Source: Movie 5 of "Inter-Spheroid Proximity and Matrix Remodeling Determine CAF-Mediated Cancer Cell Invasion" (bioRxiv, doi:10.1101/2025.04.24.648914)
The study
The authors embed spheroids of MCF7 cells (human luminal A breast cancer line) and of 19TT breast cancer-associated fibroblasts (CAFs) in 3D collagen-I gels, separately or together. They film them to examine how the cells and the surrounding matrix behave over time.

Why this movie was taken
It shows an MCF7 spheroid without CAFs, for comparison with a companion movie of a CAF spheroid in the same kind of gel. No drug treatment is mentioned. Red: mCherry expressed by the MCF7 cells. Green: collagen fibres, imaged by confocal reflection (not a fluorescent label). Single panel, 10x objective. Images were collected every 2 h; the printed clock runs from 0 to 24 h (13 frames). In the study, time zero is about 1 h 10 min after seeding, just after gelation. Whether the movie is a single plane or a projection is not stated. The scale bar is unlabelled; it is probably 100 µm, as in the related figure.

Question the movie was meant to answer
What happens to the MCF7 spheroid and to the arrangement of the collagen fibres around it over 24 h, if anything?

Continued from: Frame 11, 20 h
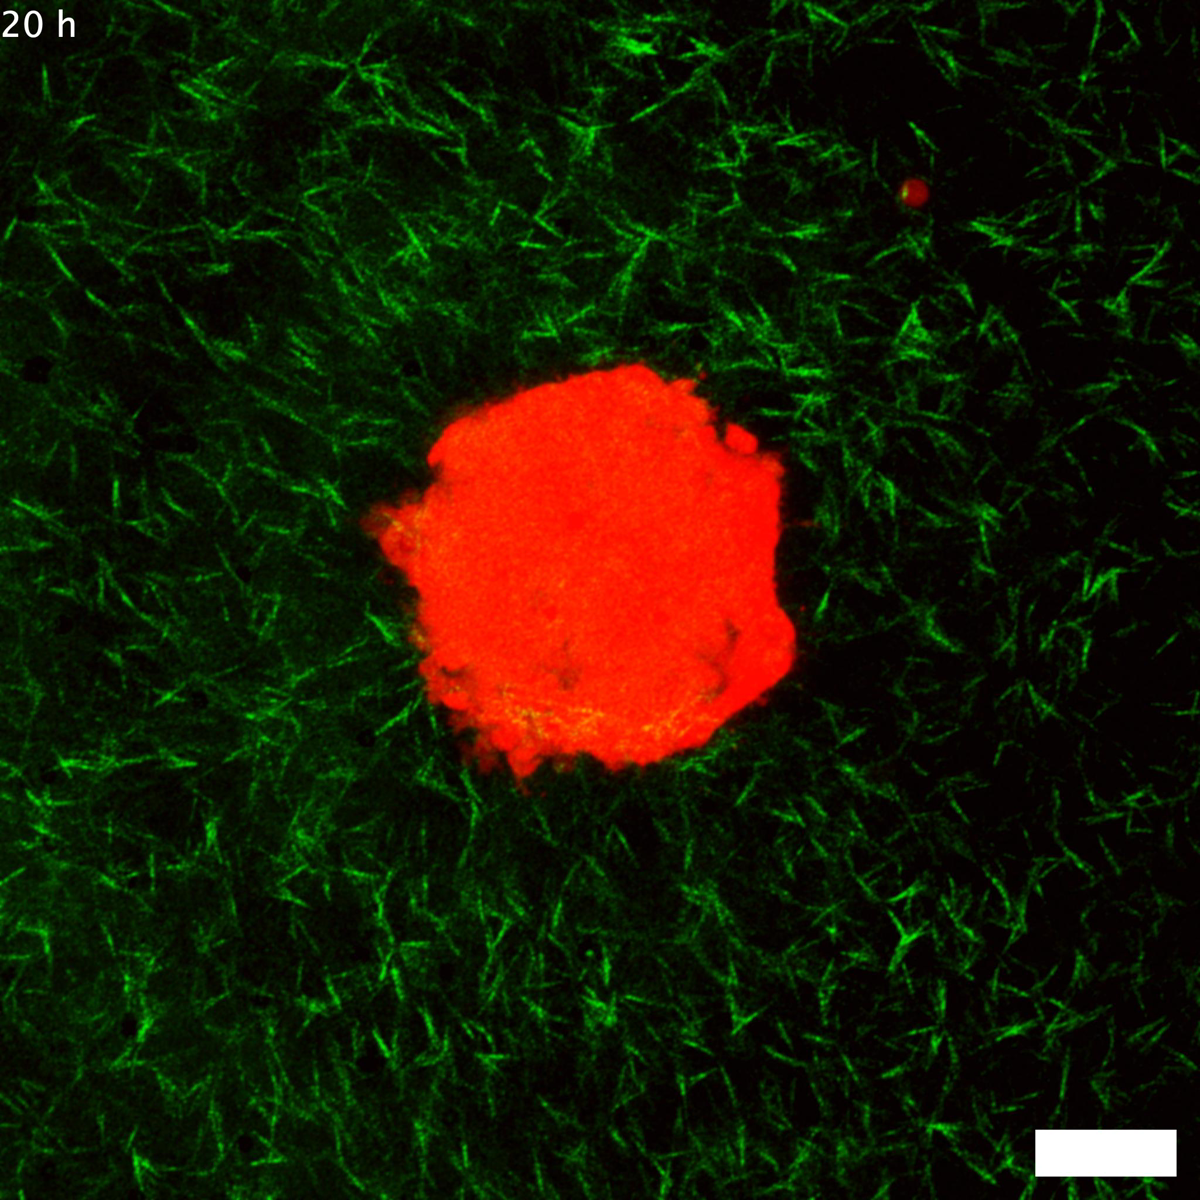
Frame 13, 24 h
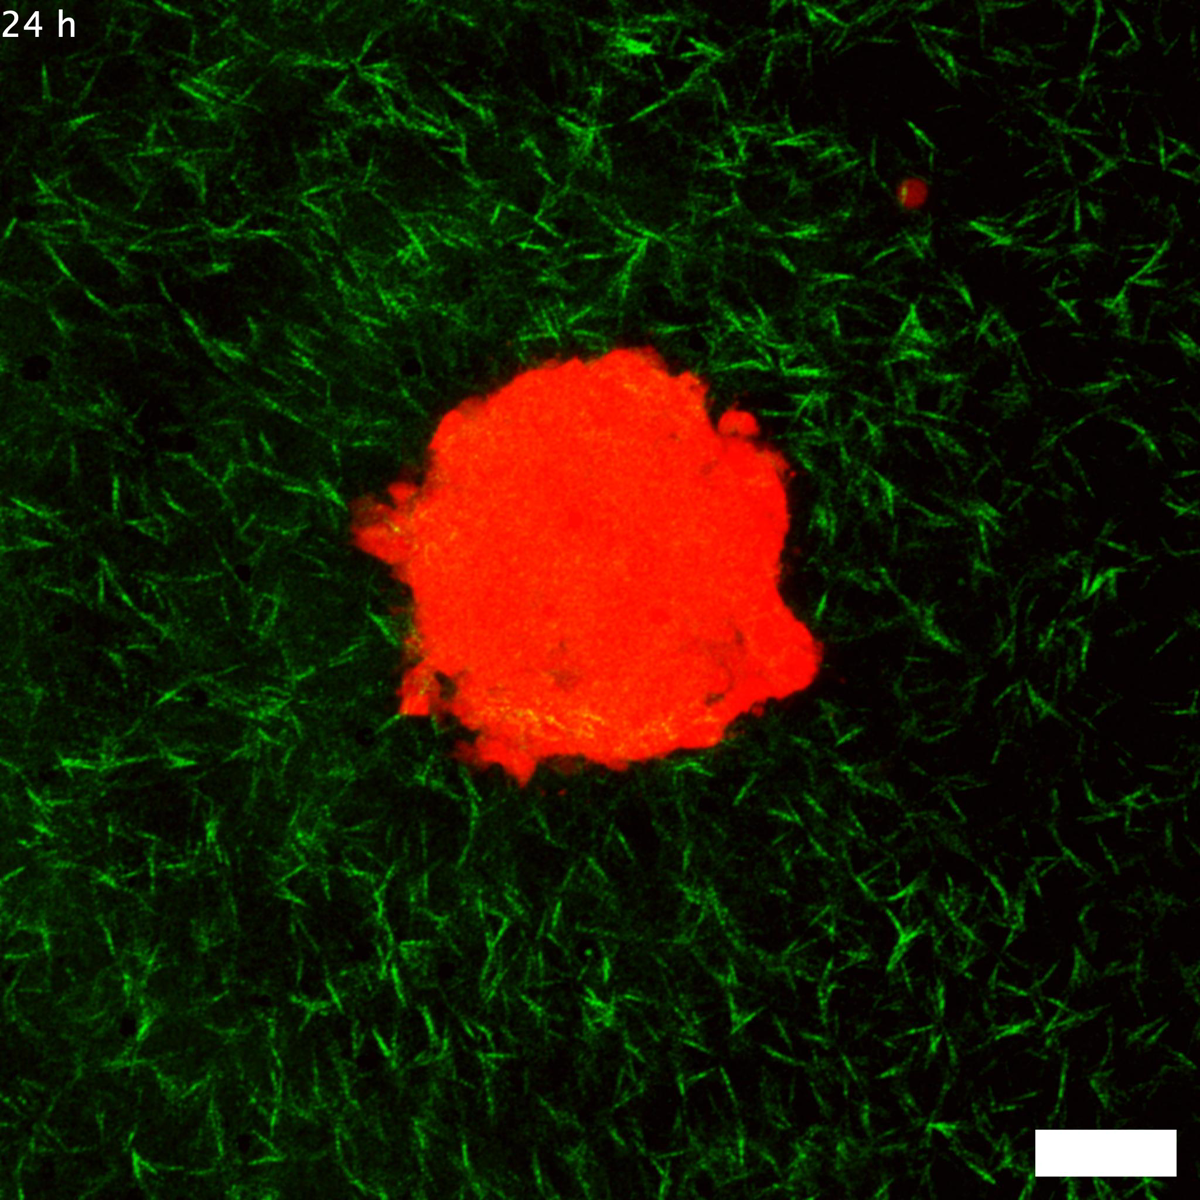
The MCF7 cells end the day still joined in one mass, with growth concentrated in a few cohesive lobes. The lower right bulge and a new blunt lobe at the lower left each push out nearly 20 µm. The bulge sharpens by 22 h and is broad again at 24 h, repeating the earlier point-then-fill sequence and supporting cell bodies following a protrusion. The left lobe's faint tip gains about 8 µm while its body thickens behind it, the upper margin gains about 10 µm, and the bottom barely moves. On the right shoulder the protruding cell material becomes a two-lobed cap on a narrow neck but stays attached; no cell visibly escapes.

Since 0 h the projected area has grown by almost 90%, equal to a 37% wider disc. If the mass stayed spherical its volume would have risen about 2.6-fold, more than the one doubling that would widen it by 26%. Division therefore probably cannot supply all of it in a day; spreading within the imaged plane and active motility are likely too.

Fibre-like reflection persists within the lower margin and now appears under the upper margin, where cells reach nearby bundles. Surrounding fibres show no clear radial alignment. Since 2 h, however, they have crept about 3–4 µm toward the spheroid on most sides and more above it, fading with distance. They move opposite to the expanding border, so weak net pulling is more likely than pushing, although slow gel settling is not excluded.

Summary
MCF7 cells are epithelial cancer cells, held together in other work by E-cadherin junctions, that can push, grip or cut collagen. At 0 h they form a compact, smooth spheroid, about 220 µm wide if the bar is 100 µm, in a mixed-direction fibre network. By 4 h surface cells have begun to protrude, first at the upper and right margins; by 8 h thin processes also reach into the fibre-rich lower left. Some protrusions are transient: the upper right spike is replaced by a blunt lobe at 12 h. Others grow, including the left lobe from 6 h and the lower right bulge from 18 h. By 24 h the projected area has grown by almost 90%, equal to a 37% larger diameter. A sphere growing this way would gain 2.6-fold in volume, more than one doubling of the cells, so spreading and motility probably add to proliferation. The cells remain connected, and no cell visibly escapes.

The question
The spheroid expands unevenly and its outline becomes lobed, but it sends out no invading strands or escaping cells. Fibre directions outside it stay mixed, without clear radial alignment. The fibres are not quite still: from 2 to 24 h they creep about 3–4 µm toward the spheroid on most sides, more above it, and less farther away. Before that, the pattern changes near and far by 2 h, perhaps partly from settling or a focus shift. In the companion CAF movie, fibres at similar distances move about 15 µm inward between 2 and 8 h and align more radially near the spheroid. The movie therefore answers clearly that this MCF7 spheroid does not reorganise collagen at long range as CAFs do. It shows local change where cells touch fibres, and it cannot settle what drives the slow creep, nor exclude degradation or movement out of plane.

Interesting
1. The spheroid expands asymmetrically. Its upper border advances about 60 µm, the midline of the bottom under 20 µm, and the largest bulge enters the fibre-poor right side. Around the border, advance tends to be greater where fewer fibres show, but the trend is borderline and from one spheroid. Sparse collagen may offer less resistance; the left lobe shows that fibres do not block advance. Test with density-patterned gels, 3D imaging and repeats.

2. Collagen creeps inward while the spheroid grows outward. The isolated mCherry-positive body drifts about 6–7 µm toward the spheroid over the day, in broadly the same direction as the fibres near it, as if carried by the gel. In other tumour spheroids, contractility likewise gave inward matrix movement even when cells could proliferate (PMC7192581). Yet around the MCF7 spheroid of another movie from this study, fibres move under about 1 µm inward in a day. I am fairly confident in the creep, less in weak traction as its cause. Test with cell-free gels and a myosin inhibitor.

3. Matrix changes most where it touches cells. A fibre ring at the lower right margin loses its inner side between 8 and 10 h as the border enters it, and an arc of fibre-like reflection within the lower margin strengthens from 10 h to about 18–20 h, then persists. Cells may press, pull or cover fibres there, or deposit matrix. I have good confidence in the events and low confidence in the mechanism, since cells also reflect light. Test with labelled collagen, z-stacks and integrin or protease inhibitors.

